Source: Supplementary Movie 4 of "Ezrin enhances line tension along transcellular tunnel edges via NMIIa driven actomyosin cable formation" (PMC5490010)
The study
The authors treat human umbilical vein endothelial cells (HUVECs) with exoC3, a bacterial toxin that inhibits RhoA and causes openings through single cells, called transendothelial cell macroapertures (TEMs). They use laser ablation, microscopy and physical modelling to ask what controls the size of these tunnels.

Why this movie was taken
It belongs to the laser ablation experiments on toxin-treated cells without gene knockdown. The cells express LifeAct-GFP, which labels F-actin (shown in grey, brighter where there is more signal), and had been treated for 24 h with exoC3 at 100 μg/ml. Cuts are made with a pulsed two-photon laser at 805 nm under a confocal microscope; here a TEM is ablated a second time. The exact times and positions of the two cuts are not stated for this movie. Single panel, one frame every 2 s, 60 frames, no printed clock. Scale bar 5 µm.

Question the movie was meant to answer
How do the tunnel and the F-actin signal around it behave over time when the laser ablation is repeated?

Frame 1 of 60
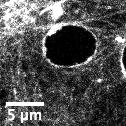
An endothelial cell spread thin on its substrate has opened a tunnel straight through its own body, and F-actin has assembled into a rim around it. RhoA normally keeps actomyosin contractile and stress fibres assembled; exoC3 inactivates it, and in earlier work on such toxins the relaxed, flattened cell lets its apical and basal membranes meet and fuse. The opening is then thought to widen like a hole in a dewetting film, pulled outward by membrane tension and resisted by line tension at its edge. Cutting the edge tests whether the actin rim supplies that resistance and whether the cell can rebuild it, here more than once.

At this moment the tunnel is a smooth oval, roughly 7 by 5.5 µm, empty of LifeAct signal and enclosed by an apparently continuous F-actin rim, as expected for an edge under tension. The rim is uneven: a thick actin-rich segment lies on the side facing the bright, probably thicker actin-dense region of the cell, while the opposite side is thin. The surrounding sheet holds diffuse actin with only faint fibres, consistent with RhoA inhibition, and a second rimmed opening lies nearby. No gap marks a fresh cut, so one frame cannot show whether the first ablation has already happened or whether the tunnel is stable.

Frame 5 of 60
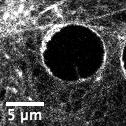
The cut edge has lost some of its resistance, and tension in the cell sheet has pulled the tunnel wider. The tunnel barely changes over the first 2 s, then jumps within the next 2 s from about 7 by 5.5 µm to about 8 by 7 µm, and afterwards nearly stalls. This jump is probably the response to an ablation, most likely on the side away from the actin-dense region, where the edge retreats farthest and the rim is now faint. The thick rim segment hardly moves, so stiffer or better-anchored actin may hold it.

The sudden stop and rounder outline suggest that tension and edge resistance rebalanced, with the surviving rim still load-bearing. A fine LifeAct-positive thread remains in the opening, probably a retraction fibre still stuck to the substrate. The edge also comes to rest beside an actin spot that kept its place, possibly an adhesion. The thick segment has become less intense and more spread out, as if stretched or partly disassembling; no clear rim reinforcement shows yet.

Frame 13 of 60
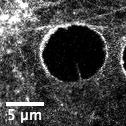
The tunnel has settled close to a new mechanical balance: over these 16 s it creeps only about 0.5 µm wider along its long axis and hardly at all across the short one. That is far slower than the earlier jump, so whatever edge resistance remains nearly offsets tension in the sheet, and no second abrupt recoil appears.

F-actin in the rim is meanwhile being rearranged. The thick segment beside the actin-dense region changes from ragged to a smoother band and now continues more evenly over the adjoining edge, probably through alignment and bundling, perhaps with some new assembly. A fibre still runs from this corner into the dense region, a possible anchor. The edge around the thread's base stays faint yet holds its position, so strong LifeAct signal is not needed everywhere for the tunnel to stop.

The actin spot near that edge fades without the edge moving away, which weakens the earlier idea that it was an adhesion holding the tunnel. The thread persists and looks more distinct.

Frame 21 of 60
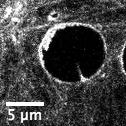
The cell has switched from holding the tunnel edge to growing across it. Within about 6 s, F-actin at the thick segment pushes a dense, ragged-fronted sheet into the opening, then spreads along the edge until the sheet is roughly 1 µm deep. The tunnel's outer outline stays near 9 by 8 µm, so this is protrusion from a stationary rim rather than purse-string contraction. In earlier TEM work, Arp2/3-driven lamellipodia close tunnels this way, and that is probably the machinery here, although the frames show only actin.

A second site builds up more slowly at the thread's base, where actin thickens into a small web, so the thread may be guiding or anchoring new membrane. The once-faint edge beside it also gains signal.

Midway, a separate hole about 1 µm wide opens abruptly in the sheet, and within seconds gains actin on one side and narrows. It could be a new TEM or laser damage. The main tunnel does not recoil, so nothing shows a second cut to its rim.

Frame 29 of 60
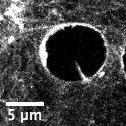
The cell is spreading its actin protrusion sideways along the tunnel edge rather than driving it steadily inward. The free tip of the F-actin sheet slides about 2 µm along the rim in 16 s, away from its starting site, and its gap with the rim fills in behind it. Where the sheet first grew, it draws back to a narrower band, so assembly probably continues at the travelling tip while older actin retracts or is compacted into the rim. The tunnel's outer outline stays near 9 by 8 µm, so closure makes little net headway. Nothing resembles a second cut.

The small separate hole fills within about 2 s, leaving a dense actin patch that fades over the next 10 s or so. This fits rapid local repair followed by actin disassembly, but does not reveal whether the hole was a TEM or laser damage.

The thread in the opening gains LifeAct signal and becomes more continuous, suggesting actin is added along it. The nearby actin spot also strengthens without the edge moving.

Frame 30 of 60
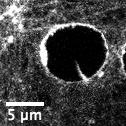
The cell holds the tunnel in the same balance over these 2 s. The opening stays near 9 by 8 µm with no recoil, so sheet tension and edge resistance still nearly cancel, and nothing shows a second cut.

The protrusive F-actin remains concentrated in a compact, lens-shaped patch about 1 µm deep, fused to the rim beside the actin-dense region. Its leading end has not clearly moved further along the edge, so the sideways spread has at least paused. Behind it, the rim is slightly narrower and its inner border more ragged, which fits continued retraction or disassembly of older actin, although a change this small could be frame-to-frame fluctuation.

The faint rim between the patch and the thread's base looks a little more continuous, a possible start of reinforcement that needs later frames to confirm. The thread bows slightly while its base and tip stay put, suggesting it is not pulled taut and probably bears little load.

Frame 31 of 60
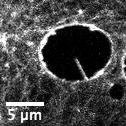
The cell has reorganised its actin far more than two seconds of the earlier pace would allow. The compact protrusion has collapsed into a narrower rim, and actin structures across the whole sheet, far from the tunnel, no longer match those of a moment before. A focused cut would not readily change the whole sheet at once, so this is probably the start of a separate recording of the same tunnel, made to follow the second ablation. The true interval is unknown and rates across this step are unreliable.

The cell has not closed the tunnel. Its clear opening is about 0.8 µm longer, near 9 by 7 µm, while the short axis is unchanged, so tension may now be less even. That stretch alone does not establish a second cut, and no rim break is clear. F-actin has instead strengthened along the formerly faint edge beyond the old protrusion and beside the thread's base, suggesting the cell reinforced its rim, though the stretch between them stays weak. The thread is straighter, possibly pulled taut.

A separate opening, nearly 2 µm wide, has appeared in the sheet. It has little actin rim, so it may be young; whether it is a TEM or damage is unclear.

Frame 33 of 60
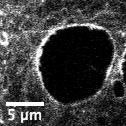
The cell has lost edge resistance again, and sheet tension has pulled the tunnel open in a second jump. After 2 s with no clear change, the edge on the thread's side retreats about 3 µm within the next 2 s. The clear opening grows by about 60% in area, from about 9 by 7 µm to about 11 by 9 µm, stretched obliquely toward the retreating edge. The absolute widening is roughly twice that of the first jump, but the relative widening is almost the same. This abrupt, one-sided recoil is probably the second ablation: it fits the interruption suspected just before, and it follows two quiet frames just as the first did.

The weakly labelled stretch near the thread's base gives way most, while the actin-rich rim opposite hardly moves and stays intact, so resistance is unequal around the edge. The actin-reinforced segment beside the thread's base swings outward but stays fairly straight, leaving an angular outline; it probably resists bending or stretching. The bright thread is gone from its old place, and only a very faint strand lies nearly 2 µm away, nearer the reinforced segment. It may be the old thread dragged along and depleted of actin, or a new retraction fibre. The small neighbouring opening narrows from round to oval, as displaced cytoplasm squeezes against it. The newly retreated edge carries little F-actin, so it has not yet been reinforced.

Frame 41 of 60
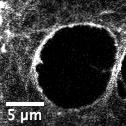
The cell is approaching a new force balance after the second cut while restarting protrusion on the uncut side. The clear opening creeps from about 11 by 9 µm to nearly 12 by 9.6 µm, adding about 17% in area. Its lower edge retreats mainly in the first 6 s and then nearly stops, and the angular outline rounds off, so the recoil is giving way to slow relaxation.

On the rim beside the actin-dense region, F-actin swells within about 6 s into a blunt patch. Its tip slides roughly 1 µm along the edge, sharpens into a point and slows, while the band behind smooths out. This repeats the sideways spreading seen after the first cut, probably again branched-actin growth, but closes little of the gap.

The cytoplasm between the tunnel and its neighbouring openings is squeezed into a narrow, actin-rich bridge, through compaction, new assembly or both. The lowest edge remains faint, so reinforcement is uneven.

The faint strand keeps its inner end in place while the edge beside it retreats, and it becomes traceable almost back to the rim. That fits a retraction fibre stuck to the substrate, whether or not it is the original thread.

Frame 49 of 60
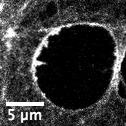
The cell now holds the enlarged tunnel almost steady, near 11 µm across, while it starts protrusion at several sites along the uncut rim. The opening gains less than 3% in area over these 16 s, so sheet tension and edge resistance have nearly balanced, with no sign of another cut.

Beside the actin-dense region, the sideways-sliding patch stays at one site and turns inward: its F-actin becomes a narrow spike, whose tip advances roughly 0.5 µm, mostly in the second half of the interval. The band next to it thins, which helps carve out the spike. This shape suggests bundled, filopodium-like actin, although a folded lamellipodium could look similar. Further along the same rim, two ragged F-actin patches appear within about 2 s and thicken over the next 6 s, probably new branched-actin growth. None yet closes much of the gap.

The lower edge keeps only a thin, weak F-actin rim. It brightens for a few seconds early in the interval and then falls back, so lasting reinforcement there is not yet established even though the edge has stopped retreating. The actin-rich bridge persists between the openings, whereas the faint strand fades.

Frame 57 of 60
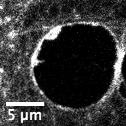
The cell now concentrates its protrusive actin at one site on the uncut rim. Of the two ragged patches, the one farther from the spike grows over these 16 s into a dense, smoother-fronted F-actin lobe, nearly 3 µm along the edge and about 1.3 µm deep. That broad shape fits a branched-actin lamellipodium. The other patch briefly sharpens into a hook, then collapses into the rim within about 2 s. Competition for actin or its nucleators could explain this, but so could independent turnover.

The spike stops advancing; it thins and its outer part dims, suggesting that assembly at its tip has slowed. A faint fibre linking the growing lobe to an actin spot deeper in the sheet becomes clearer, perhaps anchoring the lobe against pushing forces.

The tunnel stays near 11 µm across, so the lobe covers only a little of the gap without drawing the rim inward. F-actin now strengthens modestly along the lowest edge and where that edge meets the bridge, the first sustained rise there since the second recoil, so slow reinforcement is probably under way. The faint strand is no longer distinguishable.

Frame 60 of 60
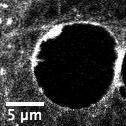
The cell redistributes its protrusive actin along the uncut rim over these last 6 s instead of driving it further across the gap. The F-actin lobe flattens from about 1.3 µm to nearer 1 µm deep, its inner front becomes slanted, and its end away from the spike slips roughly 0.3 µm along the edge. The rim between lobe and spike thickens and turns ragged, so actin is probably assembling there again, or flowing back from the lobe. The spike persists without advancing. The fibre behind the lobe becomes more diffuse, giving little support to my idea of a lasting anchor.

The bridge sharpens into a denser F-actin band, probably by compaction or bundling, while the lower rim stays thin and patchy, so reinforcement remains uneven.

The tunnel is still about 11 µm across. Each probable cut was thus followed by rapid widening, a new balance and local actin protrusion, but this movie ends without closure.

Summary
ExoC3 blocks RhoA, so the endothelial cell relaxes and flattens. In current models, sheet tension then widens the tunnel while an actin-supported edge resists [PMC10959525]. The tunnel starts as a rimmed oval, its clear opening about 6.7 by 5.1 µm. Between about 2 and 4 s it jumps by nearly 60% in area, probably from the first cut, then creeps to about 8.2 by 7.4 µm by 24 s. By 40 s F-actin builds a sheet about 1 µm deep on the uncut rim, which slides along the edge until 56 s. At the midpoint, between 58 and 60 s, the whole actin pattern changes at once, so a second recording probably starts here and later times are nominal. The rim beside the thread's base is then stronger, yet between 62 and 64 s the opening jumps by about 60% again, to about 11 by 9 µm, probably from the second cut. It nearly settles, around 11 µm across on average, by 80 to 96 s. The cell then builds a spike and a lobe on the uncut rim, while F-actin stays concentrated in the bridge to a neighbouring opening. The tunnel never closes.

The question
The movie answers partly. Each probable cut produces an abrupt, one-sided widening, followed by slow creep to a new, larger plateau (frames 3 to 13 and 33 to 49). Each jump follows two quiet frames, and a companion movie from the same study states that its cut came after 2 s, which supports reading both as cuts. The relative jump is almost the same both times, so the tunnel remains as sensitive to the second cut as to the first. The opening grows stepwise to about 3.5 times its starting area by frame 60. F-actin is weak on the freshly retreated edge and recovers only in part: the rim is stronger at frame 31, after an unknown delay, and after the second recoil the lower edge gains signal only by about frame 57, still patchy at frame 60. Protrusive F-actin appears after both recoils (frames 21 and 41 to 60) without closing the tunnel. This supports an edge that bears load and is partly rebuilt. Neither cut is directly visible, and one cell without an uncut control cannot show that actin alone sets the size.

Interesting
First, F-actin concentrates in the cytoplasmic bridge between openings (frames 33 to 60). Tension may recruit or align actin there, or squeezing may simply compact it. Accumulation is clear but its cause is not; a membrane or volume marker, myosin II imaging and cutting the bridge would separate these.

Second, protrusion after both recoils favours the rim facing the actin-dense region and often slides sideways (frames 21, 41, 60). That side may retain nucleators or adhesions. I am fairly confident of the bias in this cell, but both recoils were on other parts of the edge. Cutting the protrusive side, imaging Arp2/3 and inhibiting it would test this.

Third, faintly labelled edges stop retreating before a strong rim appears (frames 13, 41 and 49). Falling sheet tension, membrane curvature or sparse actin could hold them. Confidence is moderate, because LifeAct may miss thin cables. Measuring membrane tension while imaging actin, myosin II and ezrin would help.

